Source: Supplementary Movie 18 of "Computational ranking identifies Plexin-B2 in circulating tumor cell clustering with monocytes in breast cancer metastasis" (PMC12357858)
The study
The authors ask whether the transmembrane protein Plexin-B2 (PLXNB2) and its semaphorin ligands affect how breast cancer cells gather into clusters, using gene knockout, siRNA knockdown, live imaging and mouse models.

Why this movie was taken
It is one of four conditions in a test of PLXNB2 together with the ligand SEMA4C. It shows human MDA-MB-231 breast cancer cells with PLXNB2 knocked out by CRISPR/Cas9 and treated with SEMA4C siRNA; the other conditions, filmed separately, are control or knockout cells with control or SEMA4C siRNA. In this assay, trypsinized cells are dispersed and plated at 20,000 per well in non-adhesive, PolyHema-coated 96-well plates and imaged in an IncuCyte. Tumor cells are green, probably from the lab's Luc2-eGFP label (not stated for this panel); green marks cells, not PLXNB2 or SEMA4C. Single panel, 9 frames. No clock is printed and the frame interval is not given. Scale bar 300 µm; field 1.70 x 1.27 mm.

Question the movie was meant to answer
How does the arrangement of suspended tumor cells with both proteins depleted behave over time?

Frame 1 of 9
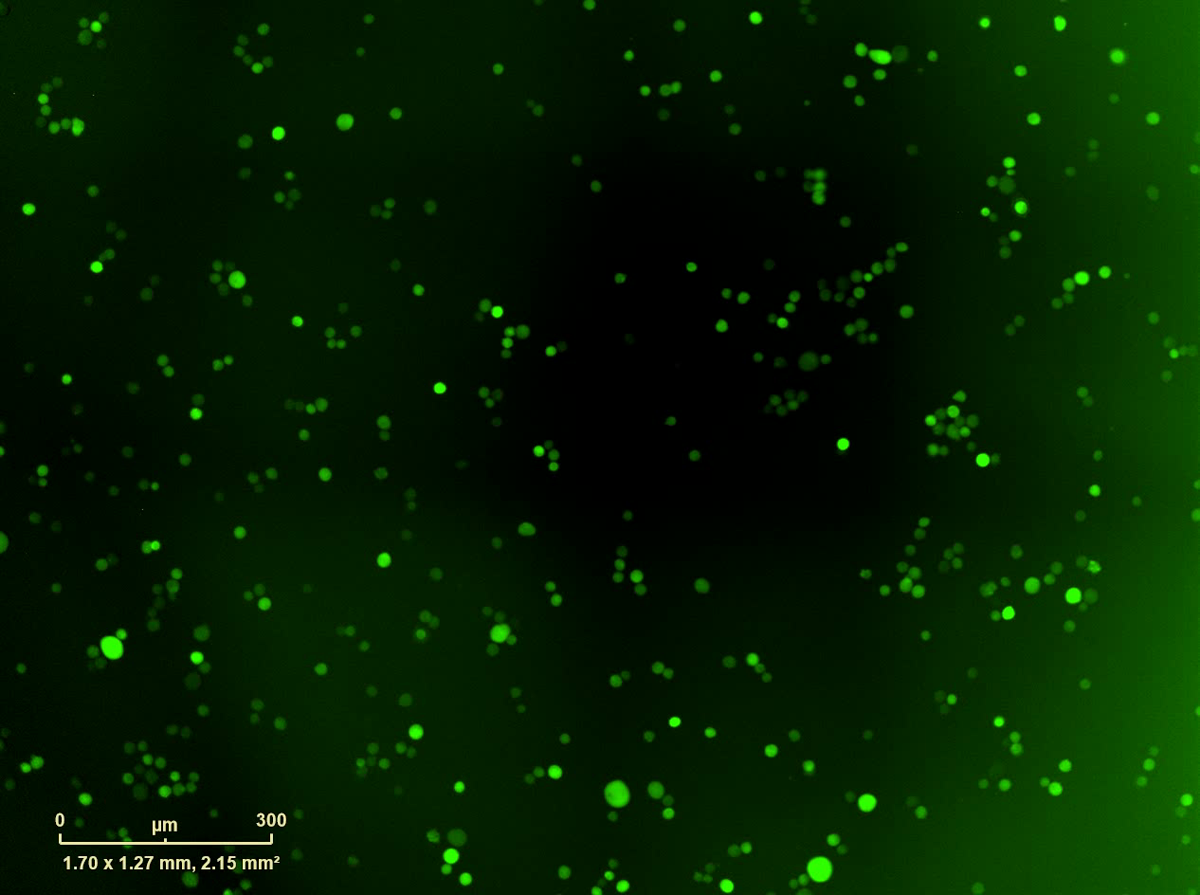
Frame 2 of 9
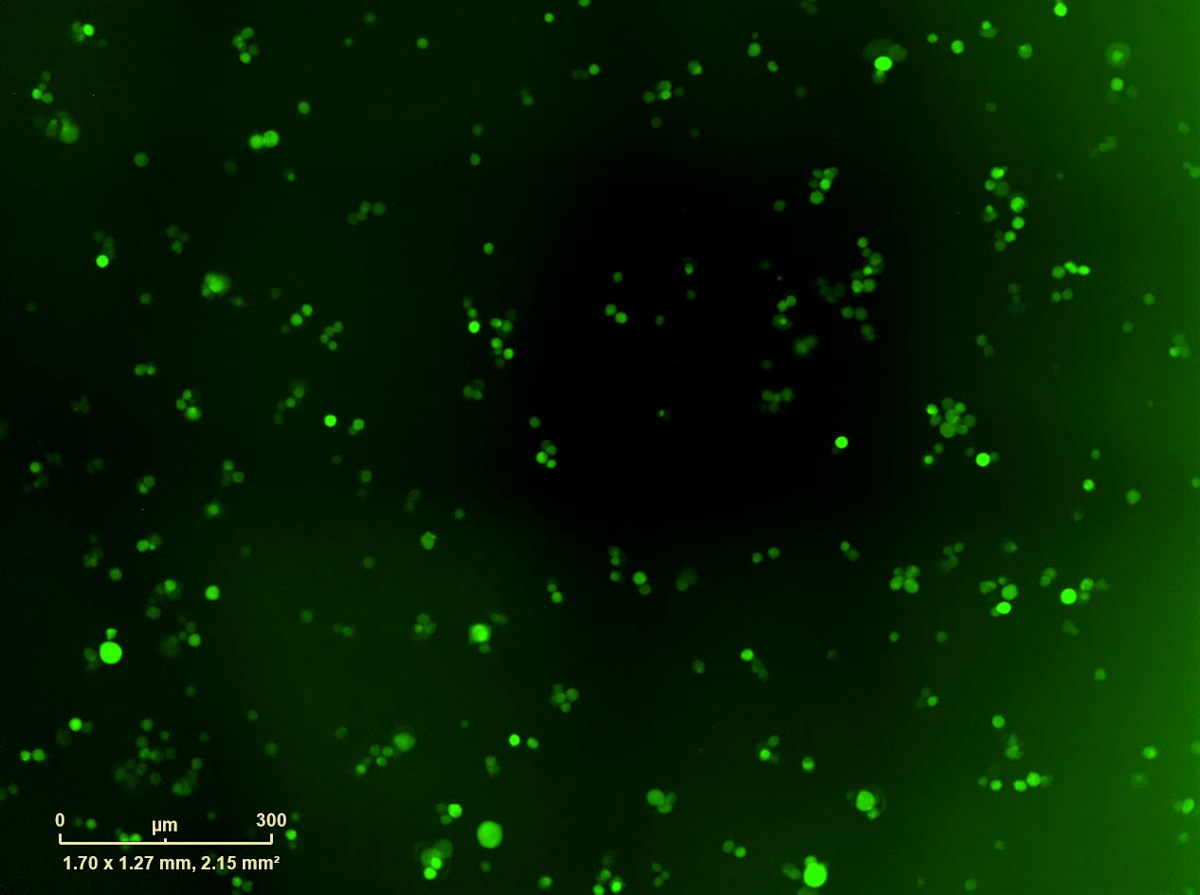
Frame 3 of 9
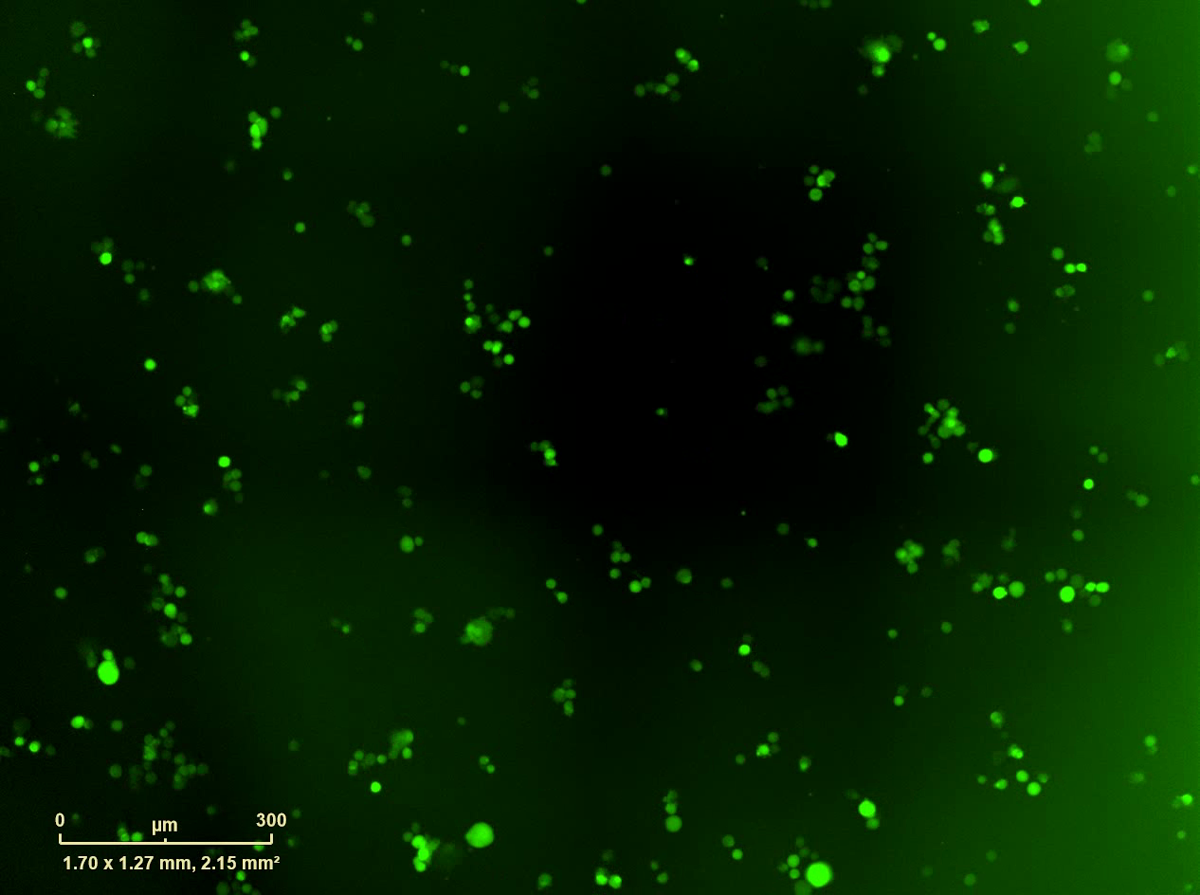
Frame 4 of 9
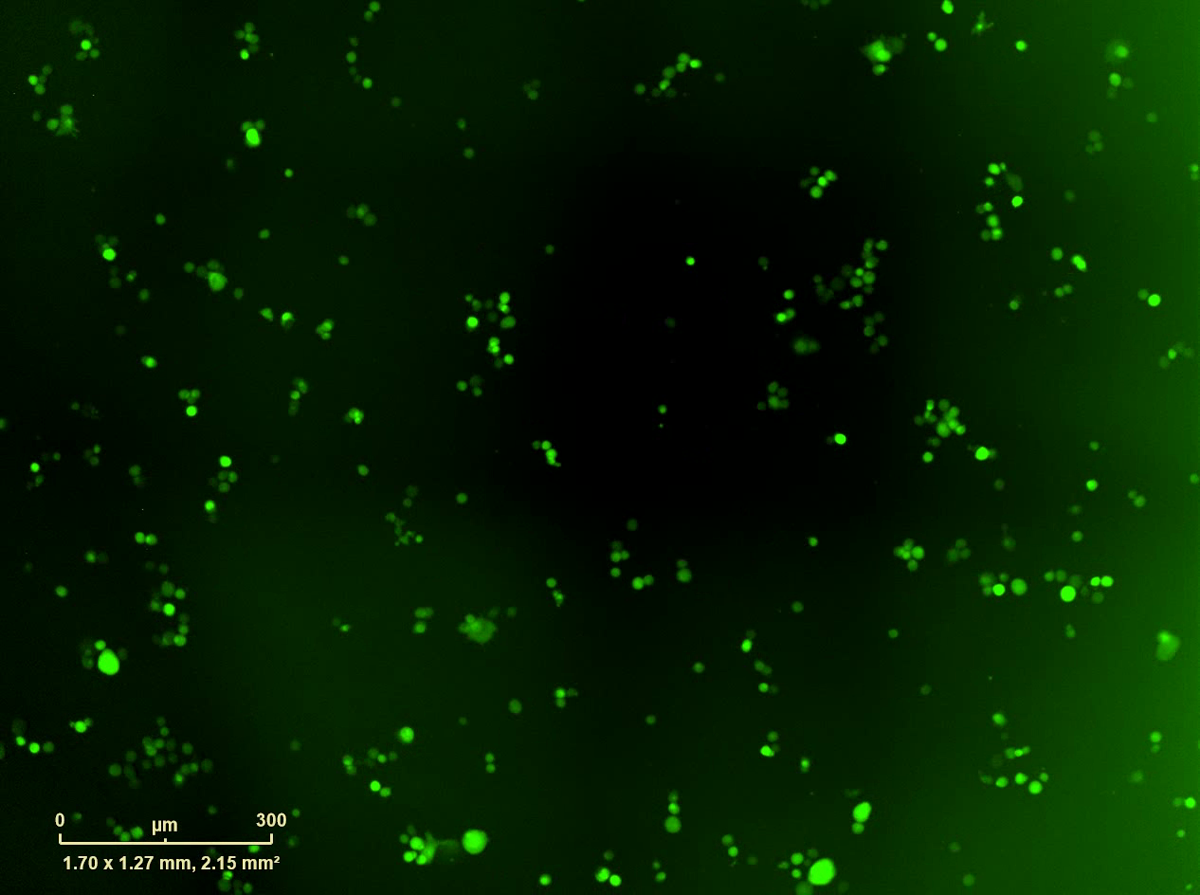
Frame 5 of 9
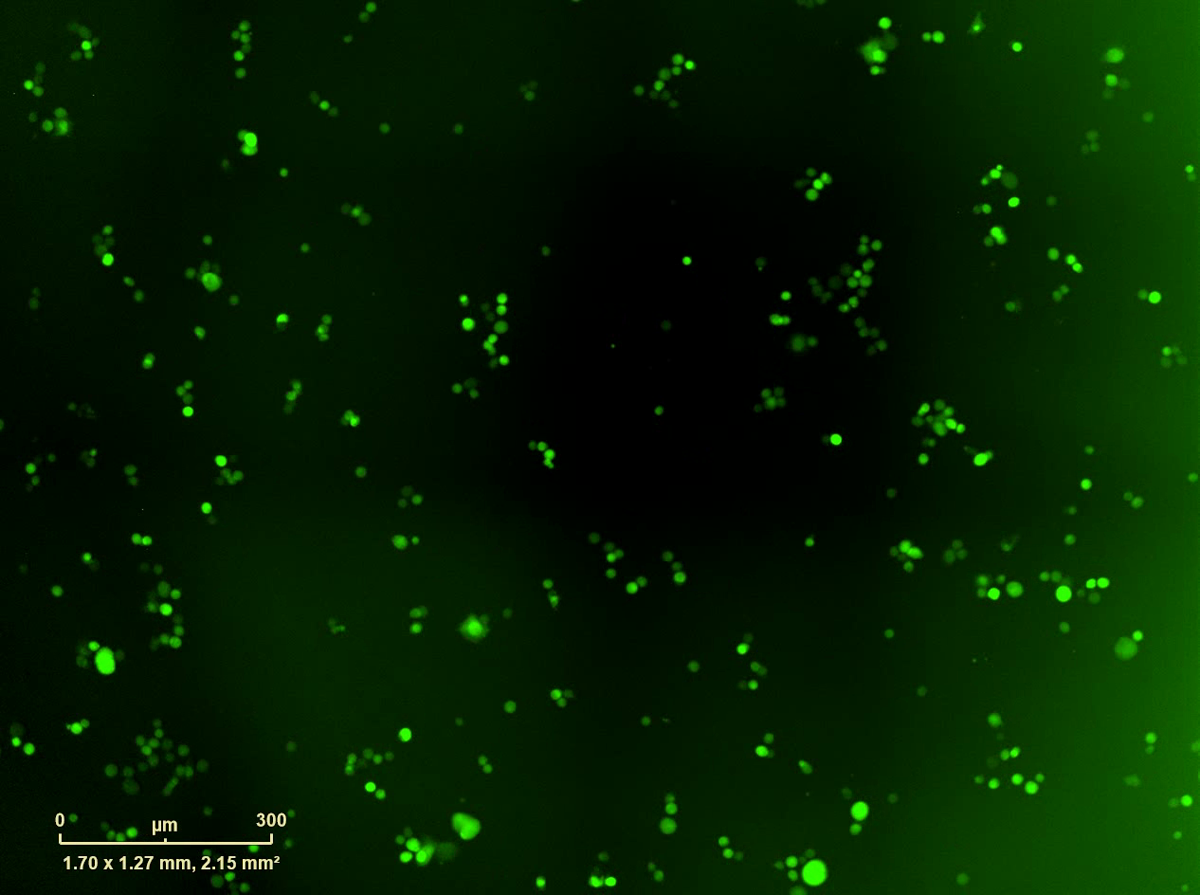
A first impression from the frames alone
Cells stop moving whether or not they touch a neighbor, so settling or weak substrate sticking may set the low clustering. Seen: the fraction of cells keeping their place rises from about a quarter early to nearly nine in ten (notes). This includes single cells and the lower-left group of dim cells, which keeps roughly its layout and visible gaps from about frame 3 to frame 8. Established: cell-cell adhesion cannot immobilize cells that touch nothing, although settled cells can lie still without adhering. Inference: cells may lose mobility through settling, weak sticking to the PolyHema, or tethering by unlabelled material such as DNA, matrix or glycocalyx. The double-depletion phenotype could then be partly a failure to meet neighbors. If PLXNB2 loss itself causes the arrest, that would be a role in cell-substrate interaction or surface properties separate from adhesion between cells.

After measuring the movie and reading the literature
Knockout cells stick down, even when alone
In two filmed wells of Plexin-B2-knockout breast cancer cells, even single cells touching nothing stop moving on the supposedly non-stick floor while control cells keep roaming, but knockout cells in another experiment of the same paper roamed freely and formed big groups, so losing the gene is not enough to explain the stopping, which may be partly an assay fault.

The assay plates tumor cells on a floor they should not stick to and reads cluster size as a sign of how well they bind one another. That reading assumes the cells can still meet.

In Movie 18 most soon stop moving. After removal of a 70 um field shift and a duplicated last frame, the share staying within 5.7 um per step climbs from 0.16 to 0.89. Cells at least 40 um from any neighbor follow nearly the same course as touching cells, though a little behind at the end. Contact between cells cannot hold those. The arrest is not complete: from frame 3 to 8 about a third of isolated cells move or vanish. The lower-left group keeps its rough layout, 85% of 13 cells within 12 px.

The other wells of the same figure sharpen this. From step 5 on, isolated cells stayed in 119 of 149 cell-steps here and in 142 of 178 in knockout cells with control siRNA, but in only 6 of 77 and 8 of 53 in the two control wells, even with alignment chosen to favor staying. In one control well a mark on the floor stays still while cells travel past it. Settling alone should affect both genotypes, unless currents differ between wells, which was not tested. Knockout motions are unrelated beyond close neighbors, so a single gel sheet is unlikely. SEMA4C loss is not needed.

It is tempting to call this a substrate role of PLXNB2. The available test goes against it. Knockout cells of the Fig. 3j experiment stayed in only 15 of 200 cell-steps and built a group of 111 linked cells, against 15 and 20 at most in the arrested wells. So the arrest belongs to these two wells, their cell pool or coating, or needs the siRNA transfection as well. One field per condition cannot separate these. Lower contact between cells may also contribute.

Could pinning explain poor clustering? Among three knockout wells, the mobile one clustered and the two pinned ones did not. That is suggestive only. Against it, control cells with SEMA4C siRNA stay mobile yet cluster less than full controls, in a field with fewer cells, and the paper's averaged curves show low clustering in two knockout pools.

In the parts read, the paper reports no tracking or attachment test; its unchanged motility is from transwells. The nearest work I opened finds that Plexin-B2 loss in stem cells lowers active integrin, which does not predict sticking. What is left as new is a real arrest and a caution about static clustering assays. The deciding test is the same pools in interleaved wells of one coating lot, with and without gentle agitation.

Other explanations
Rivals to holding:
1. Settling in locally still medium, no sticking. For: arrest builds over frames 1-5; no force was applied. Against: control wells with the same field shift at 6-7 keep moving (6/77, 8/53); but convection may differ by well, untested. About 20%.
2. Artefact or unequal frame interval. For: no clock is shown. Against: all four Fig. 4f wells share the 6-7 shift (less clear from cells in Movies 15 and 16; clear from the floor mark in 15), suggesting one schedule; duplicates score 1.00. About 5%.
Rivals for the cause, if cells are held:
3. Coating or well position. For: one well per condition; KO cells move in Movie 10. Against: the four wells split by genotype, which is no defence if plated in blocks. About 45%.
4. KO pool or preparation. For: KO cells of Fig. 4f show higher contrast (75-97 vs 49-67) and touching spacing of 13.2-14.4 vs 12.0-14.1 px, an overlapping range. Against: none direct. About 35%.
5. PLXNB2 loss, perhaps only with siRNA transfection (Movie 10 has no listed siRNA). For: genotype split. Against: Movie 10, 15/200; KO stem cells have less pFAK and active integrin beta1. About 15%.
6. One shared gel, DNA or matrix sheet. Against: no correlation beyond 20 px; local tethers untested. About 5%.

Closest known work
Nearest: PMC8517024 (opened, passages): Plexin-B2 KO alters cell-cell and cell-matrix adhesion in human stem cells. Same: a Plexin-B2 link to substrate adhesion. Differs: KO lowers pFAK and active integrin beta1, which does not predict pinning; no PolyHema. Left as new: arrest of isolated cells in two KO wells of a static non-adhesive clustering assay, and its absence in a third KO well.
PMC7846610 (opened, passages): KO glioblastoma stem cells form fewer, larger aggregates and disperse less on laminin; opposite direction for clustering.
PMC12881594 (opened, passages): in TNBC cells, hyaluronidase does not change clustering at rest but destabilizes clusters under shear. Same: static and agitated assays can disagree. Differs: not PLXNB2, no single-cell arrest in the passages read.
PMC8120216 and PMC4466685 (not opened; search openings only): TNBC clustering assay with EGFR; Sema4C-Plexin-B2 in glioma invasion.

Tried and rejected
Whole-frame phase correlation alone (too coarse). Cell-vote registration in moving wells can lock on wrong shifts, so the comparison was repeated with the best of all shifts within 25 px in every movie; the split held. A shared gel sheet: not supported. SEMA4C loss as the cause: not supported, since KO+siCon arrests and Con+si4C does not. Cell number: arrested wells have about 350 and 600 detections, mobile ones about 250, 700 and 200-690. Template tracking of large control clusters often scored low (0.2-0.6), as they deform. The match of the Movie 15 mark at frames 9-10 (-116 px) was judged false. Not possible from the files: swirl, stains, phase contrast, agitation, replicate wells.

